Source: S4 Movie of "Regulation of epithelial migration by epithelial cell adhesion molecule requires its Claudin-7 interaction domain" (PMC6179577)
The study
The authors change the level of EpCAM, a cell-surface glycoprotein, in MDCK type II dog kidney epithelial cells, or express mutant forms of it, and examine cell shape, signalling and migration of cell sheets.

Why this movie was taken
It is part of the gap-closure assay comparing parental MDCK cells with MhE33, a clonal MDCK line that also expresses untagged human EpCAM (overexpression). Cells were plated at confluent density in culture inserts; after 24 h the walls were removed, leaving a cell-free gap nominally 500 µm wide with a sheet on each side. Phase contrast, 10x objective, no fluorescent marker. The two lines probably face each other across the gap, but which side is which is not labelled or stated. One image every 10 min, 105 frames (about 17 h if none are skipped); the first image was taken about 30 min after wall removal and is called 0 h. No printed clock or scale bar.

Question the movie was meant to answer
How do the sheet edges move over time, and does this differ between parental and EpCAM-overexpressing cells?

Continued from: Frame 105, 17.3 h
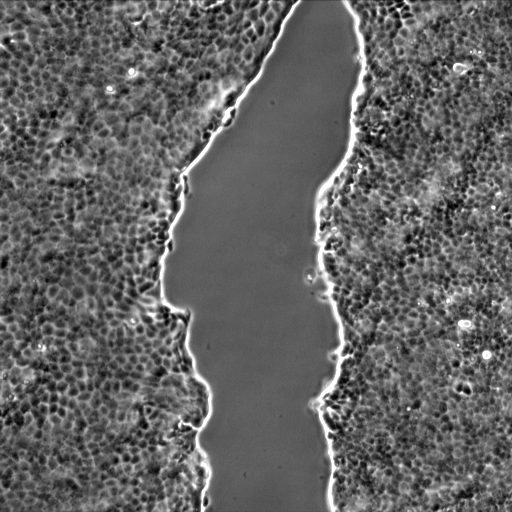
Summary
Removing the insert walls gave two MDCK sheets free space, and each advanced as a cohesive layer. In such sheets, edge protrusion and crawling followers supply traction, while cadherin junctions and contractile actomyosin transmit and restrain it; none of these was labelled here.

Until about 3.5 h both layers flowed gapward at roughly 5-20 µm/h, with rear rows moving about as fast as the edges or faster. That flow then died from the margins inward. From about 3.3 h the sheet of larger cells built a multi-row finger from its ragged border site. The finger gained roughly 25 µm/h to 10.8 h, while cells behind it slipped back at 8.0-9.1 h and then flowed forward again. It veered along the gap and merged into a slanted front by 14.5 h, partly at the field's limit. A flap-capped lobe advanced at the far field edge from about 6.7 h, a lower bulge led from 10.8 h, and a stepped corner advanced by 17.3 h.

The denser sheet moved more slowly. One salient formed by 6.7 h, stalled, and was partly levelled as its flanks filled. At 17.3 h the gap was still open, at about 41% of its starting area.

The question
The movie answers this partly. How the edges move is clear. Scaled to the nominal 500 µm gap, the mean advance is about 185 µm (11 µm/h) for the sheet of larger cells and 112 µm (6.5 µm/h) for the denser one. The lead is local: the lower halves advanced about equally until nearly 10 h and separated later, while along the middle the denser sheet gained more (about 145 against 117 µm), helped by its salient.

Which line is faster is not shown, because the lines are unmarked. The companion movie of another overexpressing clone, titled as faster than MDCK, has the same layout: one sheet sends out a multi-row finger and gains about 182 µm, the smoother one 93 µm. By analogy the larger-celled sheet is probably MhE33. Cause is not settled either. Larger cells alone can be faster in MDCK (PMC5990758), and in the companion movies titled as EpCAM-depleted cells outrunning parental or control cells, the larger-celled side is also the faster. One border began ragged, and this is one field.

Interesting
1. Active flaps accompanied slow advance. The denser sheet kept thin flaps (5.2–17.3 h), and at 5.2–6.7 h its salient spread while rows behind stood still. The faster sheet often moved with a smooth rim, though its far lobe carried a flap too. Flaps may adhere weakly, or hidden protrusions and followers may drive the faster sheet. The mismatch is clear; the cause is a guess. Traction microscopy, with labelled actin and paxillin at matched density, would test it.

2. Sheet flow rose, stopped, partly reversed and resumed. Slowing spread inward over more than 100 µm within about an hour in both sheets, resembling known MDCK velocity waves (PMC5990758). I am confident of the flow, less so of its cause. Blocking lamellipodia with an Arp2/3 inhibitor, in both lines at matched density, would test whether these are such waves.

3. Much of the gained area came from outside the view. Cells near the field's outer limit moved gapward about 108 µm in the faster sheet and 65 µm in the denser one, over half of each edge's advance. Modest cell enlargement and division may supply the rest. Nuclear tracking in a wider field, with and without a division blocker, would separate these. The main finger's start at the ragged site is a single case.

